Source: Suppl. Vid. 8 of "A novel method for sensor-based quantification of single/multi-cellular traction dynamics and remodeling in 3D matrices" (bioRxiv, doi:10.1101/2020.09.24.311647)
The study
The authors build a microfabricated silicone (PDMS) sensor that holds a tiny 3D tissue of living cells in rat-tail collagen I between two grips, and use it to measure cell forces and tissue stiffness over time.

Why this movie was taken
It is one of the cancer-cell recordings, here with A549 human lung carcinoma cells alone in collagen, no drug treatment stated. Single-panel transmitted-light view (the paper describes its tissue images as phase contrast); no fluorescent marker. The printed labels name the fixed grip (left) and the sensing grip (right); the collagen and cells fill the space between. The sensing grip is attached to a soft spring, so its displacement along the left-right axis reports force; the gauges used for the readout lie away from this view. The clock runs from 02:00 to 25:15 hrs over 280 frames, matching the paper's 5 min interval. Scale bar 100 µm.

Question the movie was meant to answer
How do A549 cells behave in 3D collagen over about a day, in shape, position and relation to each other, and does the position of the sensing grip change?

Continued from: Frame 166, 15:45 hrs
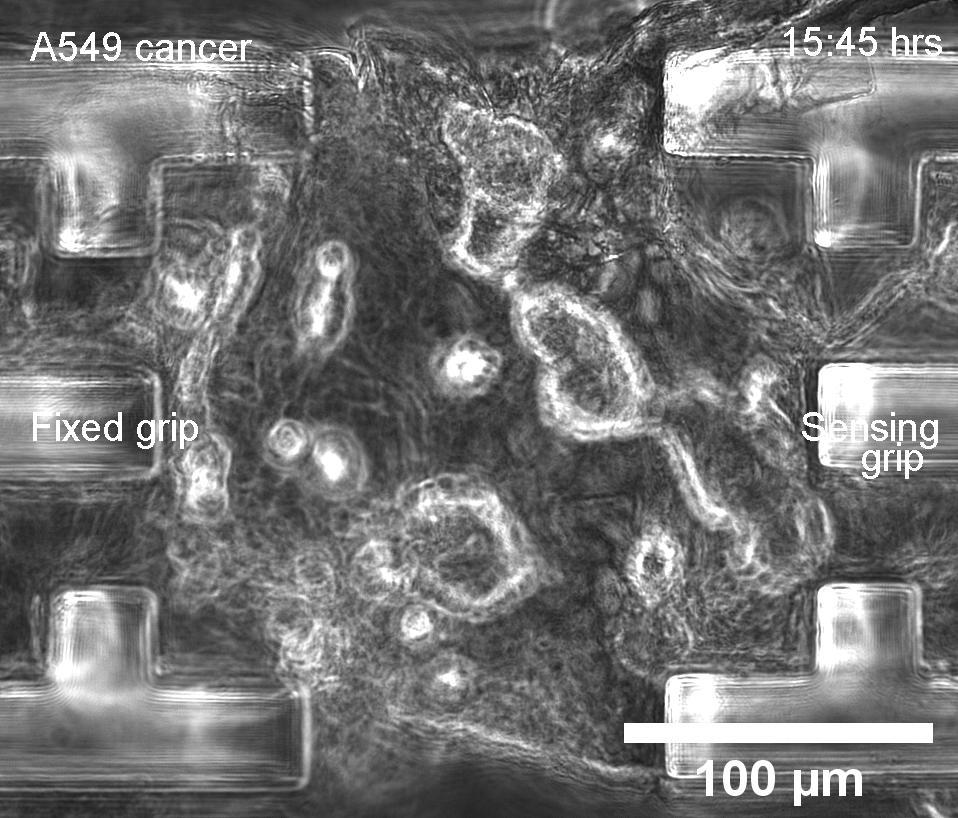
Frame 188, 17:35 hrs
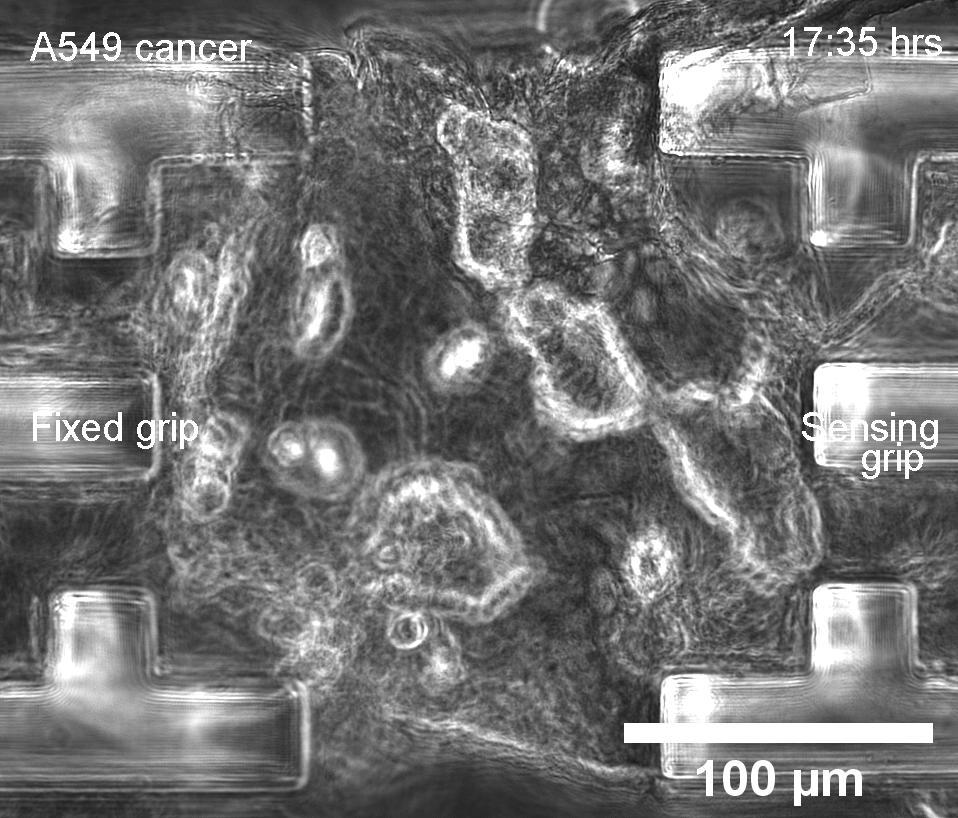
The A549 groups are absorbing neighbours and spreading, while their pull on the collagen becomes easier to detect. The central group's outline extends around the small cell on its fixed-grip flank by 16:05–16:20. The group then broadens into a dome with a flat base and a pointed sensing-side corner, suggesting cadherin adhesion brings the cell in while anchored corners hold the edge taut. Near the fixed grip, two touching round cells come under nearly one outline, mostly after 17:15, although overlap in depth remains possible.

The large body's bridge runs smoothly into the near margin of the angular cell at its far end by about 16:20–16:40, and together they outline a broad, dark lobe. The earlier "bridge" may therefore be partly the margin of a thin, spread cell. A second process sharpens again toward the sensing grip, while the group above narrows and straightens.

The sensing grip moves about 1.4 µm inward, the fixed grip roughly 0.3 µm in the same direction. The remaining 1 µm or slightly more supports a modest net contraction, probably helped by cell links nearer the grip.

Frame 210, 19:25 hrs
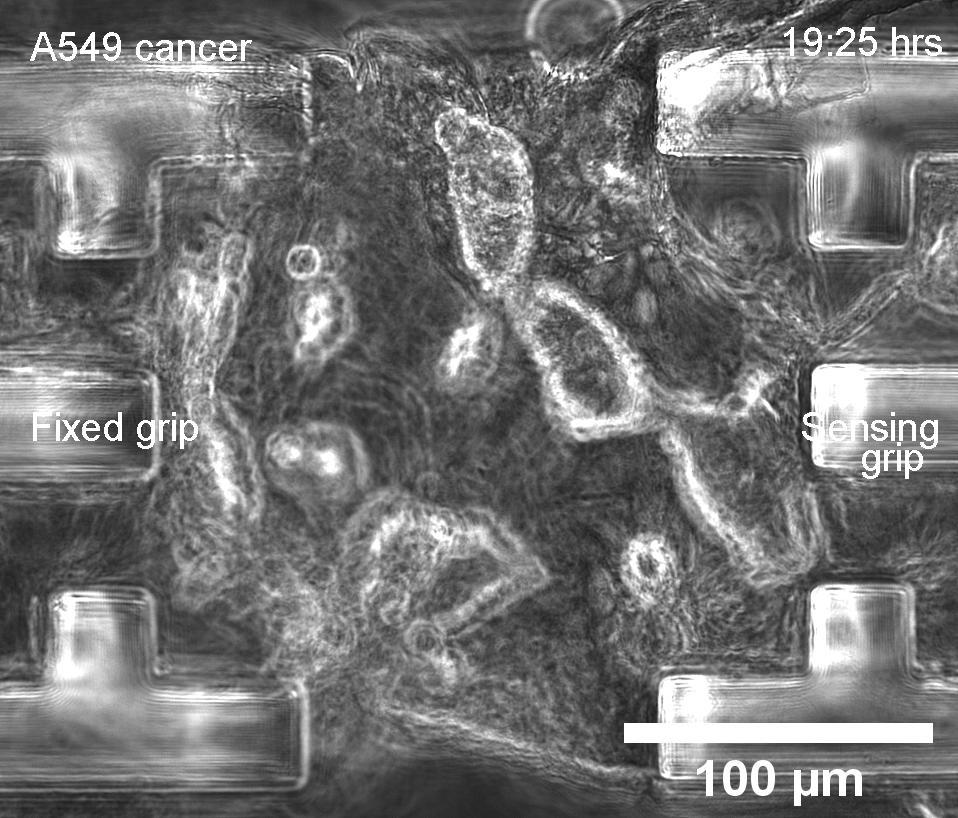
The A549 groups are stretching between anchored points while their free edges tighten, and their summed pull on the collagen seems to be growing. The central group keeps its sensing-side corner, but its dome sinks by about 10 µm, mostly between 18:10 and 18:50. By 19:25 it is a wedge with a sharp tip advanced a few micrometres. Actomyosin tension against integrin anchorage probably shapes it, though cells shifting in depth could contribute to the collapse.

The group above the large body loses its squared end by about 18:30 and tapers toward that neighbour, while the large body's outline smooths. Along the fixed grip, the beaded cells become one spindle-shaped mass in line with the strand above. The bright cell between the central group and large body turns lumpy by 18:10, then elongates; early spreading or blebbing could explain this.

The sensing grip moves about 1 µm inward while the fixed grip stays nearly still, strengthening the evidence for modest net contraction.

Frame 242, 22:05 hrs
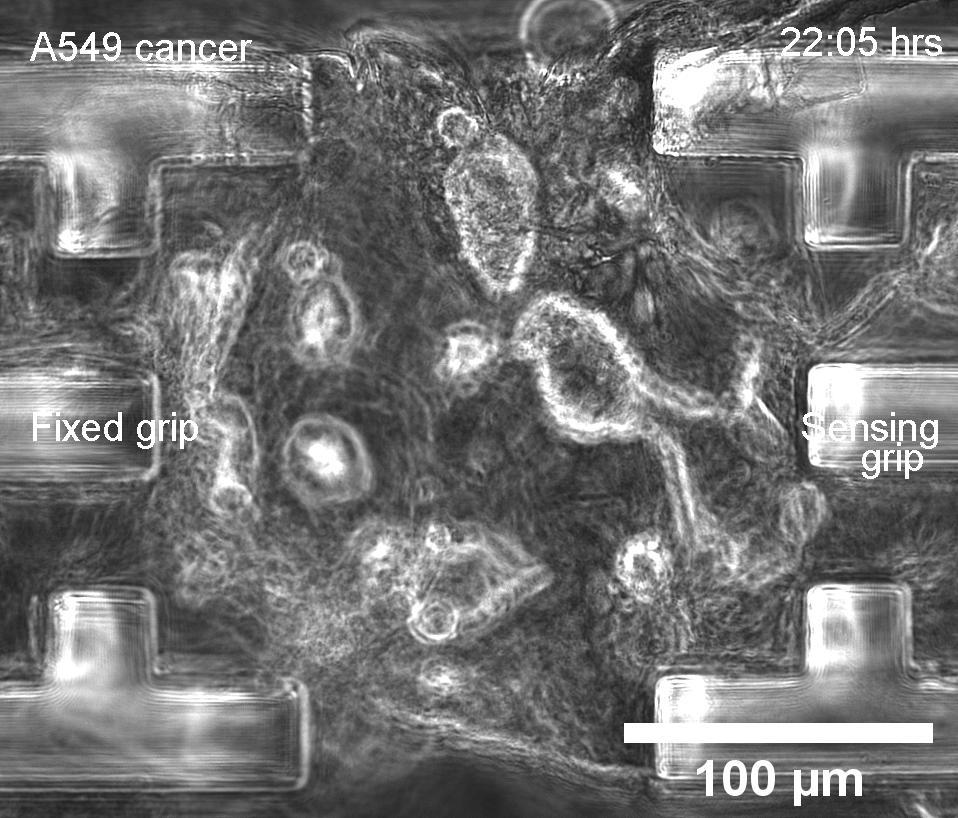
The A549 cells are pulling the collagen bridge in further even as some links between groups let go. The group nearest the top of the bridge loses its neck to the large body by about 20:20, and its end withdraws. It shortens, and by 22:05 a round body about 13 µm across sits at its opposite tip, probably a bleb or a separating cell.

The large body's squared base rounds while its lower link narrows into a stalk with two clear edges, most evident after 20:45. This supports a true cell process, at least now, rather than only a spread cell's margin. The broad lobe beyond it collapses after 21:40, leaving a small rounded body near the sensing grip; released adhesions and cortical recoil would explain this.

The central wedge holds its anchored tip while a round bleb or vacuole enlarges at its base by 20:20. Near the fixed grip, the touching pair smooths into one oval.

The sensing grip moves about 1.3 µm inward and the fixed grip stays still, so net contraction continues despite local retraction.

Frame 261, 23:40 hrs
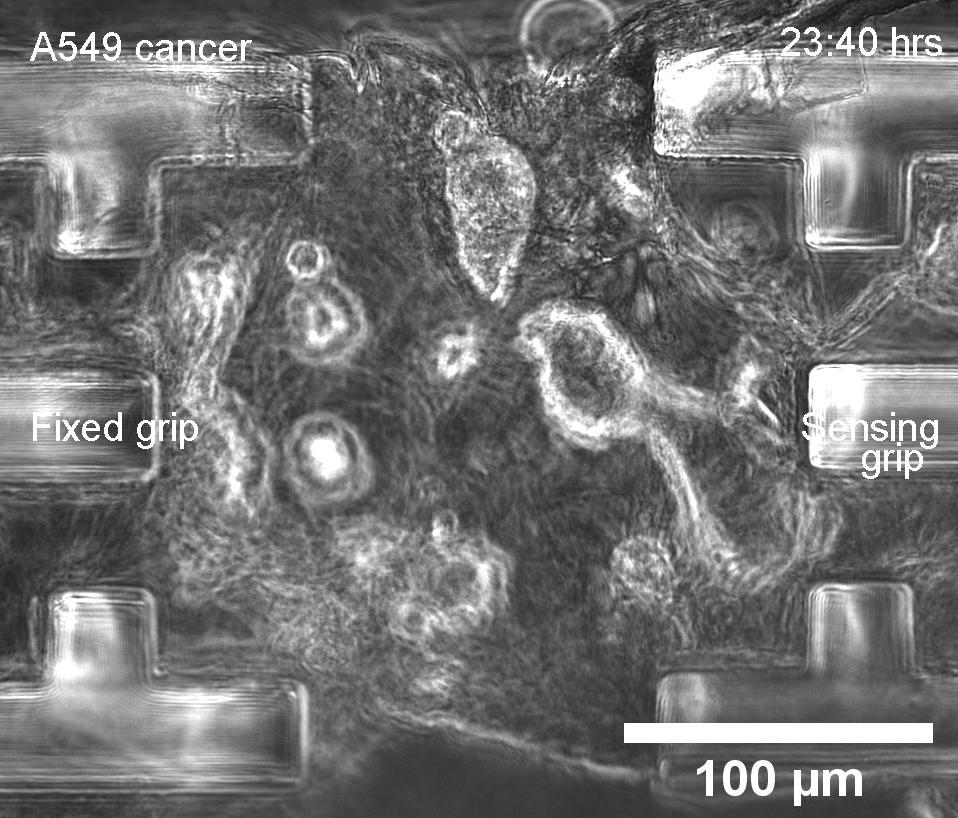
The A549 cells are exchanging anchorage: the central group lets go while cells nearer the sensing grip reconnect. The wedge keeps its point until about 22:50, blunts by 23:10, then rounds quickly, drawing its leading edge back roughly 13 µm by 23:40. Released integrin adhesions, followed by cortical recoil, would explain this. Its basal round body also loses its outline, perhaps reabsorbed as a bleb or moved in depth.

The large body's lower stalk stays intact and curves farther toward the sensing grip. The small round body there stretches from about 22:50, and by 23:25–23:40 a faint arc joins them, so the lobe's collapse was reversible. Respreading of cell material or tensed collagen could form this arc. The group above tapers to a point toward the large body, while its small round body settles against it, weakening the separation reading.

The sensing grip eases outward about 0.3 µm by 22:30 and then stays within about 0.2 µm of that position while the wedge lets go. Contraction therefore paused before the central anchor was lost, and the release itself cost no measurable pull; other cells or the collagen probably carry the load.

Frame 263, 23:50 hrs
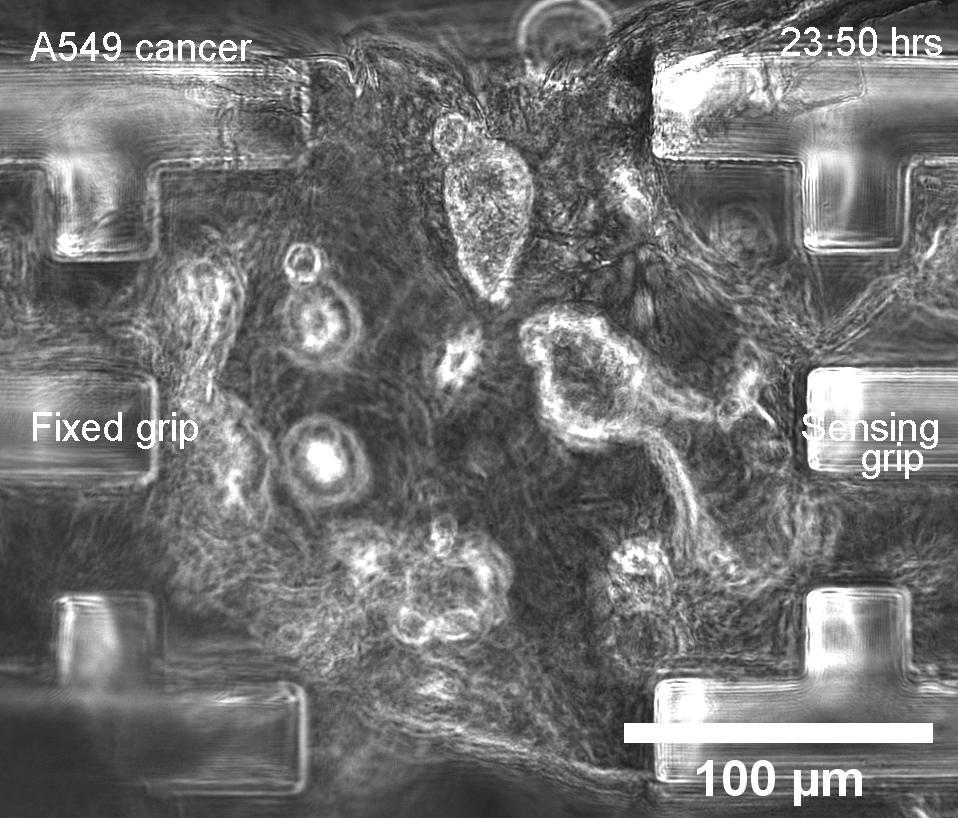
The A549 cells mostly hold their arrangement over these ten minutes, so the released group has not visibly re-anchored or pulled again. It stays rounded low in the bridge. Small round outlines show clearly at its base again by 23:50, which favours depth or focus change over reabsorption for the basal body lost earlier, although new blebs are possible. A dim patch crosses from the lower sensing arm at 23:40, over this group at 23:45, to the fixed grip's lower arm, still dim at 23:50; that is a passing optical shadow, not cell loss or collagen release.

The large body keeps both processes toward the sensing side, so those attachments outlast the central release. The arc beyond its lower stalk is still visible, so that reconnection is holding for now. The small bright cell beside the large body changes from a compact ring to a slanted oval, perhaps by early spreading or by turning in depth.

The sensing grip shows no inward shift beyond the slight drift shared with the fixed grip, so contraction still appears paused.

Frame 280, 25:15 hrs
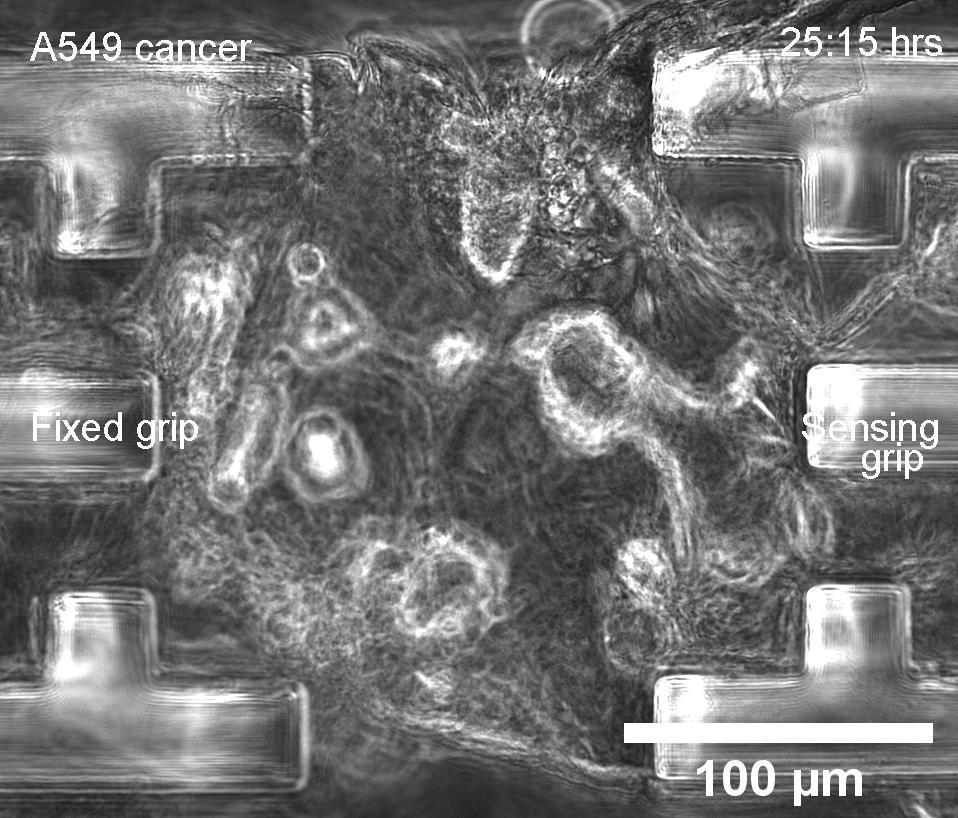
The A549 cells end the recording by reshaping abruptly while their net pull on the bridge eases and then returns. The group above the large body keeps a smooth outline until about 24:35. At 24:40 its sensing-side flank gives way and turns ragged and granular, and by 25:15 small round bodies crowd there while its pointed end has blunted. Such an abrupt onset fits blebbing or break-up of dying cells, but cells dispersing into the collagen cannot be excluded.

Along the fixed grip, the spindle-shaped mass draws out into a rod about 40 µm long, beside the smoothed oval, which stays compact. A round cell becomes triangular. Its corner points along a faint strand to the small bright cell beside the large body, suggesting new adhesion and traction along collagen. The large body keeps both processes, but the arc beyond its lower stalk breaks up after about 24:20, so that reconnection did not last. The central group stays rounded.

Relative to the fixed grip, the sensing grip eases outward about half a micron between 24:15 and 24:40, then moves inward about 0.8 µm by 25:15, matching its farthest inward position so far. Contraction has therefore resumed, perhaps through the newly stretched cells; local collagen changes as the upper group breaks up could also contribute.

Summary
A549 cells in this collagen bridge behave as adhesive, slowly contractile groups. Cadherin contacts and cortical tension probably draw cells together, while integrin–actomyosin traction anchors them to fibres and loads the sensing grip.

At 02:00 most cells are round. By 03:35 touching cells compact into shared bodies, but compaction is reversible: around 05:10–05:35 the four-cell group near the sensing side divides and its last-joined cell moves onto the large body. From about 09:35 the groups develop angular corners and long processes. The large body's sensing-side process extends and fades repeatedly between 09:10 and 15:45, and by 19:25 the central group is a pointed wedge.

The sensing grip moves inward gradually, most convincingly between 15:45 and about 21:35, then holds. The central group lets go at about 23:10–23:40 without a visible loss of pull. After 24:40 the group near the top of the bridge is ragged, perhaps dying or dispersing, while the large body keeps both processes and the grip moves inward again by about 0.8 µm by 25:15.

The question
The movie answers this partly. The changes in shape and relation are clear: round cells (02:00) compact and trade partners (05:55), then spread and link by processes (12:50, 19:25). Positions change mostly through local rearrangement, and several cells near the fixed grip stay compact throughout; parental A549 cells are also mainly spherical in other 3D collagen I gels (PMC3738636).

The sensing grip does move. From 05:55 to 25:15 it shifts about 6 µm toward the fixed grip, whose edges move roughly half a micron or less; the early change from 02:00 is less certain because focus differs. The approach is not steady: short outward easings, as near 15:00 and 24:40, interrupt it. This supports modest net contraction, but force needs the gauge readout. Without a cell-free or contraction-blocked control, passive gel change or drift cannot be excluded, nor pull assigned to particular cells.

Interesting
1. The A549 groups merge, split and change partners (03:35–07:00), so their cohesion may be fluid, with weak or fast-turning cadherin contacts. I am fairly sure of the exchange, less of the mechanism, because cells overlap in depth. Labelled E-cadherin and nuclei in confocal stacks, with E-cadherin blockade, would test it.

2. The large body's process returns along a similar path (09:10, 12:50, 15:45) and persists to 25:15, suggesting that aligned collagen keeps a reusable track. Between other cancer cells, traction can leave permanent collagen bundles (PMC5635002). Confidence is moderate, since part of it may be a spread cell's margin. Membrane labelling with collagen reflection imaging would show whether fibre alignment precedes each extension.

3. The inward grip position survives the central group's release (23:10–23:40). Other cells may hold the load, or the collagen may have been permanently remodelled. The later easing and renewed inward move (24:15–25:15) suggest that part of the load is still active. The movements are clear against the fixed grip; their cause is a guess. Blocking myosin and then lysing the cells would separate active tension, which should relax, from plastic shortening, which should remain.

